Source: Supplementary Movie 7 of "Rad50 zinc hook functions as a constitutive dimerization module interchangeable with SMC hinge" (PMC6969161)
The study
Mre11/Rad50 is a DNA repair complex of two Mre11 nucleases and two Rad50 ATPases. Each Rad50 has a globular head, where Mre11 binds, and a long, thin coiled-coil arm ending in a zinc-binding "hook". Two Rad50s can pair at the heads and at the hooks. The authors image purified human, yeast and bacterial complexes in liquid to see their shapes and movements.

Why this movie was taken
It shows the bacterial version, purified wild-type E. coli SbcCD (SbcC is Rad50, SbcD is Mre11), without ATP and without DNA. Protein was added to the chamber during scanning, so that molecules could be caught before attaching fully to the mica surface. There are no cells or fluorescent labels; colour shows height, brighter being higher. Single panel, scan size 100 × 100 nm, 150 ms per frame, about 17.7 s in total, clock at top left. Scale bar 25 nm. The scanned field sits at different positions within the black frame.

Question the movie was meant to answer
What shapes does a single SbcCD complex take in solution, and how do its parts move relative to each other over time?

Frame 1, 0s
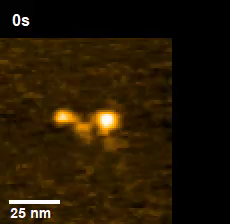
SbcCD is the E. coli Mre11/Rad50 machine: two SbcC ATPases, each with a globular head and a long coiled-coil arm tipped by a zinc hook, plus two SbcD nucleases bound at the heads. In related complexes, ATP binding clamps the two heads together, hydrolysis lets them move, and these changes control the nuclease's access to DNA ends. The arms can also join through their hooks, so the complex could be closed at the heads, at the hooks, or at both. With no ATP or DNA here, any movement should come from thermal motion and the complex's own flexibility, tempered by contact with the mica, and the experiment asks which junction holds and which one opens.

The complex now appears only partly settled on the surface. Its tallest globule is probably an SbcC head with bound SbcD, and a lower globule lies about 20 nm away. That second globule could be the other head, which would mean the heads are apart, or it could be the hook end or a raised, folded part of an arm. The small, low pieces between and beside them are probably stretches of coiled coil. No continuous arm can be traced, perhaps because loose segments move faster than the tip scans, so one frame cannot settle the arrangement.

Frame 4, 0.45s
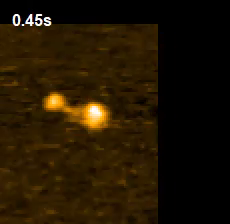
The complex stays in one piece while flexing. A thin, low bridge, probably coiled coil, now runs from the smaller globule to the taller one, so the two almost certainly belong to the same molecule. They stay about 20 nm apart while the line between them swings by roughly 10-15 degrees, as expected for thermal motion of a tethered particle loosely held on mica.

The larger globule changes more: the low pieces beside it are gone, and it now has a tall part and a lower lobe. At 0.15 s the bridge briefly curved into its lower side, so arm segments probably folded against an SbcC head. The alternatives are a second head or an SbcD subunit shifting into view, or the same body tilting. The bridge is shorter than a fully extended SbcC arm, which also suggests bending or an unseen part. Neither globule can yet be assigned as the hook, so which junction holds remains open.

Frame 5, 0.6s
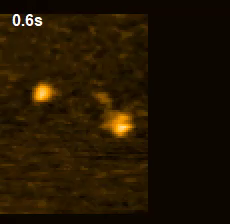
SbcCD has abruptly spread out. Within one 150 ms frame the distance between its globules doubles, from about 20 to about 42 nm, so the earlier spacing was a temporary compact arrangement and not a fixed length. The larger globule does most of the travelling within the scanned field, and its tallest part is now lower and less compact, with lobes sticking out. It has probably tilted or loosened, perhaps releasing folded coiled coil.

The bridge no longer spans the gap. A low piece remains beside the larger globule, off the direct line to its partner, and the smaller one keeps a faint stub. I read these as parts of a bent, slack arm whose middle moves too fast for the tip to record. Two heads joined only through their hooks could spread this far, but so could one extended arm with a head and a hook at its ends. The globules may also have come apart; renewed joint movement would argue against that.

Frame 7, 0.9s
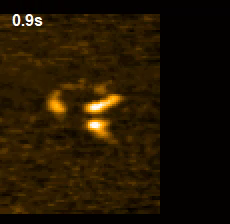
SbcCD recoils from its spread state. The globules stay about 41 nm apart at 0.75 s, then return to roughly 20 nm within one frame. At 0.75 s a thin, nearly continuous bridge, probably coiled coil, leaves the smaller globule, kinks and enters the larger one, so my earlier worry that they had come apart is now unlikely. With the ends close again, broken low segments arch around one side of the gap, as a flexible arm of nearly fixed length should when it goes slack. Without ATP, thermal bending is probably enough to drive this.

The larger body now appears as two equally tall parts about 9 nm apart. They could be SbcC heads or SbcD subunits separating within one assembly, but both parts are slanted and the gap runs along the scan lines, so one body moving during the scan would look the same. If this separation persists, a head opening becomes more likely. The smaller globule has become a lower crescent, probably from tilting; it could still be a head or the hook.

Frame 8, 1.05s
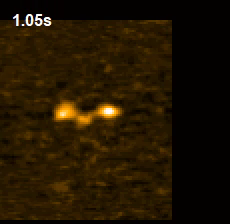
SbcCD has drawn back into a compact, connected chain. The two parts of the larger body did not stay separate: a single compact globule now sits close to where the upper part was. This weakens the case for heads opening at 0.9 s and favours one body moving during the scan, although the second part could have swung into the gap as the new middle piece.

That piece is lower than either globule and joined to both by thin bridges. I think it is probably bent or bunched coiled coil, but an SbcD subunit or a hook junction is possible. The linker now bows to the opposite side from the earlier arch, as a slack, flexible arm could. The globules are about 22 nm apart and the visible path is barely longer, so much of the contour that spanned 41 nm must be folded or unseen.

The crescent has become a compact, taller globule, consistent with tilting back. Its identity remains open.

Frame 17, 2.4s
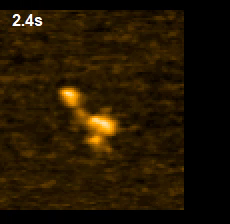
SbcCD stays compact and tethered while its larger globule repeatedly rearranges. In the frames sampled, the two globules stay about 19-24 nm apart without another 42 nm spread. The line between them swings back and forth, ending about 40 degrees from its orientation at 1.05 s. A low linker is usually visible, sometimes bowed and sometimes nearly straight, as expected for flexible coiled coil moved by thermal motion.

The larger globule is round at 1.2 s, has a side lobe at 1.5 s, is multi-lobed at 1.8 s and elongated by 2.1 s. It now has a long tall body with a lower lobe about 9 nm away. This recurrence makes a real multipart assembly more likely than I allowed at 1.05 s. SbcC heads with mobile SbcD subunits would fit, though folded arm or rotation could also make lobes.

The smaller globule usually stays single and compact, so the hook end is plausible, but a lone head is not excluded. Stable hook pairing is not yet shown.

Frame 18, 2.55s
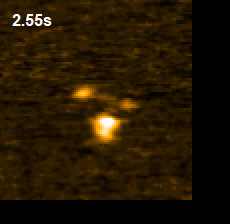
SbcCD has pulled its larger end together while its linker bows out to one side. The long body and separate lower lobe of 2.4 s have merged into one taller, two-part globule, as SbcC heads and SbcD subunits packing closer or stacking would look. One head assembly tilting upright would look much the same, so this is not yet evidence of heads engaging, and no ATP is present to clamp them.

The globules remain about 19 nm apart, but the short direct bridge is gone. A faint strand, probably coiled coil, now arcs from the smaller globule toward the larger one, with a low knob beside it. A path through that knob would be roughly 38 nm, close to the earlier 42 nm spread, which supports slack in a long flexible arm. The knob may be a kink or raised loop; a free hook end or a mobile SbcD subunit is also possible.

The smaller globule is lower and flatter, probably tilted.

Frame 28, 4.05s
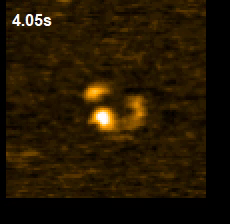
SbcCD keeps its globules close, now about 14 nm apart, while the coiled coil between them swings from one side to the other. At 2.85-3.0 s the linker is bent to one side; by 3.3 s it is nearly direct, and by 3.6 s it juts out on the opposite side as a V. Thermal bending of a slack arm probably explains this.

At 3.75 s the strands cross or branch near the V's tip, and a separate tail leaves the larger globule. A hooked strand, traceable for at least 20 nm, now curves from that globule and stops short of the smaller one. This is the clearest stretch of probable arm so far.

The knob of 2.55 s and these V shapes make two arms meeting at a hook more plausible, with a head at each globule; this weakens my suggestion that the smaller globule is the hook. The visible path is short for two full arms, however, so one folded arm, or a second arm with a free hook, remains possible.

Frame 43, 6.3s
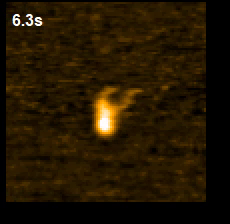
SbcCD has brought its two globules together, and they stay joined for the rest of the interval. They touch at 4.2 s and by 4.35 s form one elongated assembly; by 4.5 s a strand rises from either side of its upper end. This fits two SbcC heads, each with its own arm, so my early suggestion that the smaller globule was the hook now looks unlikely. Without ATP to clamp the heads, bound SbcD probably holds them together, although SbcD itself is not resolved.

The arms move more than the head assembly. They curve into a nearly closed loop at 4.5 s, lie closer together at 5.55 s, and from 5.85 to 6.15 s enclose an almost complete ring, about 15 nm across at 6.0 s. Its return in three successive frames supports arms meeting at their hooks. Now they end as an open V, with faint pieces beyond one tip. The hooks may have separated, but a fast or raised apex could escape the tip, so hook opening is not established.

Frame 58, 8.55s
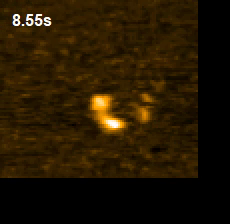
SbcCD keeps its head end together for most of this interval while its arms open and close, and then the head end comes apart. The arms form an open V at 6.6 s, and at 7.05-7.5 s one of them ends in a thicker knob that could be a hook. At 7.8 s they curve into a small, nearly closed ring. That return makes lasting hook separation at 6.3 s less likely, although the hooks could have parted and rejoined, or the arms could simply have crossed.

By 8.1 s only a distal piece of arm is traceable, about 20 nm from the heads; at 8.4 s it is a rod about 17 nm long, perhaps both arms' far ends lying together. In that same frame the head assembly splits into two globules about 12 nm apart, and now they are about 13 nm apart, joined by a lower bridge. Two frames in a row make one body moving during the scan unlikely. This fits SbcC heads parting, perhaps still tethered by bound SbcD. A folded arm or a shifted SbcD could also make the second globule. Without ATP, thermal motion probably drives this opening.

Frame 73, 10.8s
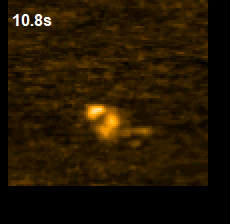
SbcCD closes its head end again and later loosens it, so the opening at 8.55 s was reversible. The two globules already touch at 8.7 s and by 9.0 s have merged into one tall body, which stays compact through 10.5 s. At 10.8 s it is lower and split into three lobes, with the outer two about 11 nm apart. Two SbcC heads plus bound SbcD, spreading from a stacked arrangement, would fit; an SbcD tether probably limits the separation. A tilted assembly or folded coiled coil could also make the extra lobe.

Meanwhile a distal piece, probably the hook region or an arm bend, stays about 20 nm from the closed heads while swinging around them. Two strands reach toward it at 9.0 s, and the path forms a nearly closed loop at 10.05 s. At 10.2 s the two strands instead end apart as an open V, yet by 10.35 s they run into one shared distal mass again. A return within one frame favours arms that stay joined, probably at hooks too mobile to record, over lasting separation. At 10.8 s one strand and a separate fragment remain, so brief hook opening is not excluded.

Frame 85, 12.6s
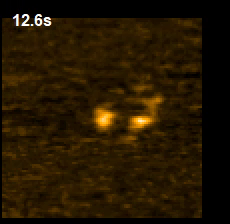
SbcCD's head end flickers shut and open, then opens wider, while its arms seem to hold it together from the far side. At 11.1 s two clean globules sit about 15 nm apart; they pack together at 11.25 s, part again to about 12 nm at 11.4 s, and form one tall body by 11.55 s. The head contact can therefore break and re-form within a few tenths of a second without ATP. At 12.0 s two touching lobes, probably SbcC heads with bound SbcD, each lead into a strand, and the strands meet distally in a nearly closed ring, the strongest sign yet of paired hooks.

The heads then part to about 11 nm at 12.3 s and about 18 nm now, with no bridge visible between them. A bent strand rises from one globule, and broken pieces arch back toward the other, as slack arms joined at their hooks would. This weakens my 10.8 s idea that an SbcD tether limits head separation: the SbcD contact may open too, although a thin, mobile linker could escape the tip. The early 20 and 42 nm spacings now also look like separated heads, with rejoining probably driven by thermal encounters.

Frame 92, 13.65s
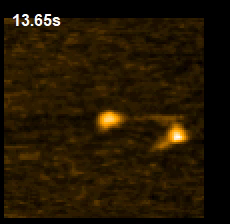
SbcCD rejoins its heads and then parts them widely, while remaining one molecule. One globule hardly moves, probably held by the mica, as its partner makes large excursions. At 12.75 s they are about 19 nm apart, with a strand nearly 30 nm long rising from the mobile one. By 12.9 s they touch, and they stay within about 14-16 nm through 13.35 s, while low strands cross, split and bunch distally. At 13.5 s the partner is reduced to low fragments, probably because it moved too fast to record. It is now tall again, about 35 nm away.

A thin strand, probably coiled coil, crosses most of that gap, so heads linked through hook-paired arms still fit best and a broken complex does not. However, both strands seemed to leave the mobile globule at 12.9 s, so my one-arm-per-globule assignment is less secure. Its tail could be folded arm or displaced SbcD.

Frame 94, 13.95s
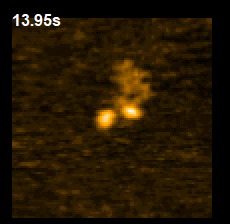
SbcCD snaps shut from its wide-open state, and its arms gather into one bundle. At 13.8 s the mobile head end is still about 38 nm from its anchored partner, but it has broken into a chain of lower lobes about 16 nm long. One body jerking during the scan could explain this, as could head, SbcD and folded coiled coil briefly spread apart. By the next frame it is a single tall globule again, about 14 nm from the partner, with a narrow gap between them: the heads are close but not merged.

A low, patchy mass, probably both coiled coils, now reaches about 25 nm from the heads. Near its base, two strands enclose a small gap. Slack arms still joined at their hooks should fold up like this when the heads return, so hook pairing is strengthened, although the hooks are not resolved. Both strands still seem to start nearer the mobile globule, so which arm belongs to which head remains uncertain.

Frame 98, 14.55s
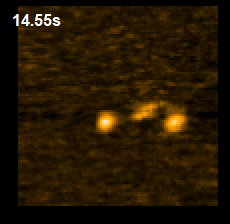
SbcCD opens its head end again, but more gradually this time, so parting does not require a single snap. Over four frames the gap grows from about 14 nm to 16, 24, 31 and now about 35 nm. The mobile head does most of the travelling, about 20 nm across the scanned field, but its "anchored" partner also slides about 8 nm in the last two frames, so the mica holds it less firmly than at 12.6-13.65 s. That steady increase fits heads diffusing along or just above the mica, without ATP to drive it.

The arms unfold as the heads separate. The bundle becomes a small ring beside the mobile globule at 14.1 s, then an arch at 14.25 s, with one strand rising from each globule toward a faint apex. This restores one arm per head, joined distally, as the best reading; the 12.9 s appearance of both strands leaving one globule was probably slack arms folded over it. The arch path, roughly 40 nm, could accommodate the present spread.

A thicker rod, probably overlapping or bunched coiled coil, now lies between the heads, linked thinly to the mobile one. The hooks themselves remain unresolved.

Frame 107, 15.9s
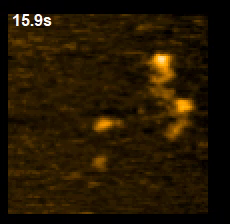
SbcCD stays open at the heads throughout, while its linker swings right around the complex. From 14.55 to 15.3 s the heads sit about 30-36 nm apart when both are caught (at 15.15 s the mobile one is only low pieces), and the arms pass from an arch on one side to a U on the other. The U path, roughly 44 nm, runs from one head toward the other with only small breaks, which supports arms joined distally. At 15.45 s an arch returns while a low piece remains on the opposite side: the linker may have flipped during the scan, or the arms may have separated briefly.

The mobile end then flickers. It breaks into low fragments at 15.6 s, is one tall globule again at 15.75 s, about 35 nm from its partner with a thin strand spanning most of the gap, and now is a zigzag chain nearly 40 nm long. Two globules about 25 nm apart lie in the chain, both 40-42 nm from the other head, which is lower and flatter. This could be a head with unfolded arm and displaced SbcD, one head caught repeatedly as it jumped, or a newly arriving complex. The intact head one frame earlier favours a jump. No continuous link to the other head is visible, so hook opening or dissociation cannot be excluded unless the connection reappears.

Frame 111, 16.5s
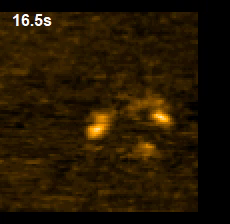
SbcCD proves still to be one molecule, with its heads wide open but tethered. By 16.05 s the zigzag chain has collapsed back to a single globule about 40 nm from the anchored one, and a nearly continuous bent strand, probably coiled coil, joins them. This makes the newly arriving complex or dissociation I raised at 15.9 s unlikely; one head caught repeatedly as it jumped now fits better.

The heads then drift closer, to about 36, 34 and now 33 nm, without rejoining. The linker straightens at 16.2 s, with a thick, patchy middle where two arms may overlap. At 16.35 s only a stretch beside the mobile head is visible, and now the linker arches to one side, as slack arms paired at their hooks would.

A separate low piece lies across the gap from the arch. It could be displaced SbcD, a loose arm segment or the linker caught twice, so brief hook opening is not excluded. The anchored body now shows two lobes about 6 nm apart, perhaps an SbcC head and its SbcD.

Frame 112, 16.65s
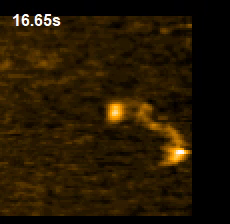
SbcCD shifts as a whole and stretches its heads apart again, drawing its slack arms into a clear connecting strand. The gap grows from about 32 to 37 nm, and a continuous bent strand, almost certainly coiled coil, can be followed for roughly 30 nm from the mobile head. It ends in a small curl, and only a faint, low bridge joins that curl to the other head. The curl could be the hook junction, with the second arm mostly moving too fast to record, or simply a kink.

The separate piece seen at 16.5 s is gone and the mobile body is taller and broader, so displaced SbcD or folded arm may have rejoined it, though the linker caught twice remains possible. Lasting hook opening is less likely. The other body's two lobes have become one compact globule, by repacking or tilting. Within the scanned field that body has jumped about 15 nm and the mobile head about 19 nm, both partly in the same direction. My "anchored" head is therefore only weakly held by the mica, and the two heads moving off together fits one tethered molecule.

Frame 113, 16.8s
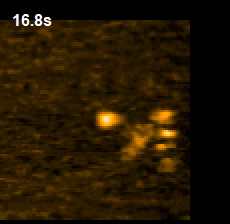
SbcCD stays open at its heads while its arms bunch into a thicker rod and its mobile head becomes restless. The less mobile head remains one compact globule and shifts by only a few nanometres. Its partner is now a column of four separate pieces about 25 nm long, 29-38 nm away. The flat-edged slices among them suggest one head jumping repeatedly during the scan, as probably happened at 15.9 s, though displaced SbcD or folded arm could account for some pieces.

The long bent strand has given way to a rod about 20 nm long that slants across the gap, forks faintly at its near end and points away from both heads. This fits two coiled coils, one from each head, lying together toward a distal, hook-paired end. A single folded arm, or a linker caught while moving, could look similar. The curl of 16.65 s has not persisted, so it was more likely a passing kink than the hook junction. No link to either head is clear, so continued joint motion must confirm the tether.

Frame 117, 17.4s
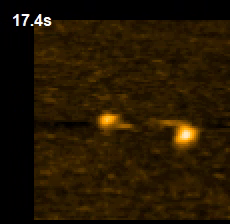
SbcCD loses and regains a clear view of its mobile head, then ends with its heads wide apart and an arm reaching inward from each. At 16.95-17.1 s the partner of the compact head appears only as low pieces about 21-30 nm away, probably because it was hopping or tilting during the scan. By 17.25 s it is compact again at about 37 nm, beside a broad, patchy mass of probable bunched coiled coil; it is now taller and about 39 nm away.

The roles of the heads have changed. Since 16.8 s the head I called steadier has slid about 20 nm across the scanned field, while its partner, once compact, holds still between 17.25 s and now. Neither head is a permanent anchor; each probably sticks to the mica and lets go in turn.

The sliding head shows its own curved strand at 17.1 s and now a short stub, facing a longer strand from its partner. This is good support for one arm per head. The break between them could hide mobile, hook-paired ends, but separated hooks would look similar. Repeated return to a ceiling near 40 nm supports a tether, although fully extended arms could probably reach farther, so slack coiled coil must go unseen.

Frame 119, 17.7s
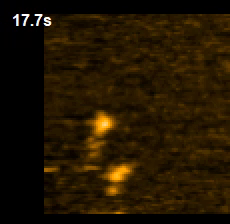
SbcCD reaches its widest head separation in these notes and then recoils, with one head swinging to a new side of the other. The gap grows from about 39 to 44 nm at 17.55 s because the sliding head moves another 5 nm away while its partner stays within about 1-2 nm of its place. Meanwhile the arms fade to a faint patch between the heads, probably coiled coil moving too fast to record. My ceiling near 40 nm was therefore too low.

The partner then lets go: within one frame it travels about 43 nm across the scanned field, while the other head shifts only about 4 nm. The gap shrinks to about 26 nm and the line between the heads turns by roughly 65 degrees. A broken low strand now runs from the slower head toward its partner, so arms still joined at their hooks remain the best reading, although the hooks are never resolved. The mobile end is lower, elongated and followed by a separate piece, as displaced SbcD or a head jumping during the scan would look.

Overall, the heads part and rejoin reversibly without ATP, while flexible arms probably keep the complex together.

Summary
SbcCD pairs two SbcC ATPases, each with a head and a long coiled-coil arm, with two SbcD nucleases at the heads. Here, without ATP or DNA, probably thermal motion drives one complex through reversible shapes, with drag from the mica and perhaps nudges from the tip. Early on (0-4 s) two globules, probably heads with SbcD, sit mostly 13-24 nm apart, with a brief spread to about 42 nm at 0.6-0.75 s. They join by 4.35 s, and the arms above them make open Vs and nearly closed rings (6.0, 7.8 s). The heads part at 8.4-8.55 s, merge by 9.0 s, then flicker open and shut between 10.8 and 11.55 s. From 12.3 s they are never seen fused again: they open wide, returning only to about 13-15 nm at 12.9 and 13.95 s. After 14.55 s they stay mostly about 30-44 nm apart while the linker swings around them. At 15.9 s one head appears as a zigzag chain, yet a strand reconnects it by 16.05 s. At 17.7 s the heads recoil to about 26 nm. The frames are re-centred on one head, which makes it look more anchored than it is: within the scanned field it holds still at 12.6-13.65 s but slides about 20 nm at 16.8-17.4 s.

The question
The movie answers partly. It clearly shows that one SbcCD has no single shape: globules merge, part and rejoin, while the low linker bends, loops and swings. The best reading is closed rings with heads together (6.0, 12.0 s) and open forms with heads apart but arms still linked (14.25, 16.05, 16.65 s). Repeated return after wide separation (13.95, 16.05 s) supports a lasting tether, probably paired hooks. The study's human movies fit this: without ATP, some human complexes show two heads apart on arms that meet at the far end, whereas hook-deficient ones show arms splaying freely from one head mass. Hooks, SbcD and individual arms are never resolved here, however, so brief hook opening (6.3, 10.2, 15.9, 17.4 s) remains possible. One molecule cannot show how common each shape is.

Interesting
First, the heads separate by 18-44 nm, often with no direct bridge (12.6, 17.55 s), so the contact between the two SbcDs may open. In other work the nuclease and capping domain of SbcD alone was mostly monomeric, and ATP was needed for SbcC to add a stable second contact; weakening the SbcD contact abolished endonuclease but not exonuclease activity on duplex DNA (PMC6265447). Heads that part this easily without ATP would fit. I am moderately sure; a thin bridge could escape the tip. Crosslinking SbcD to SbcD should block wide opening, while hook mutants should let parted heads drift away.

Second, the arms bend sharply and their visible path, about 40-44 nm, looks short for two extended arms. Condensin's related coiled coils bend over only about 4 nm, and its heads also meet and part without ATP (PMC4785793), so general floppiness may suffice. I am fairly sure of the bending, but unsure of fixed joints. Mapping bend positions in many molecules, then stiffening those sites, would test it.

Third, the heads are mostly fused from 4.35 to 12.15 s but never after 12.3 s. This could reflect slow switching or changing attachment to mica, with each head sticking and letting go in turn. Confidence is low. Dwell times from many molecules on other surfaces, or single-molecule FRET with and without ATP, would separate these.

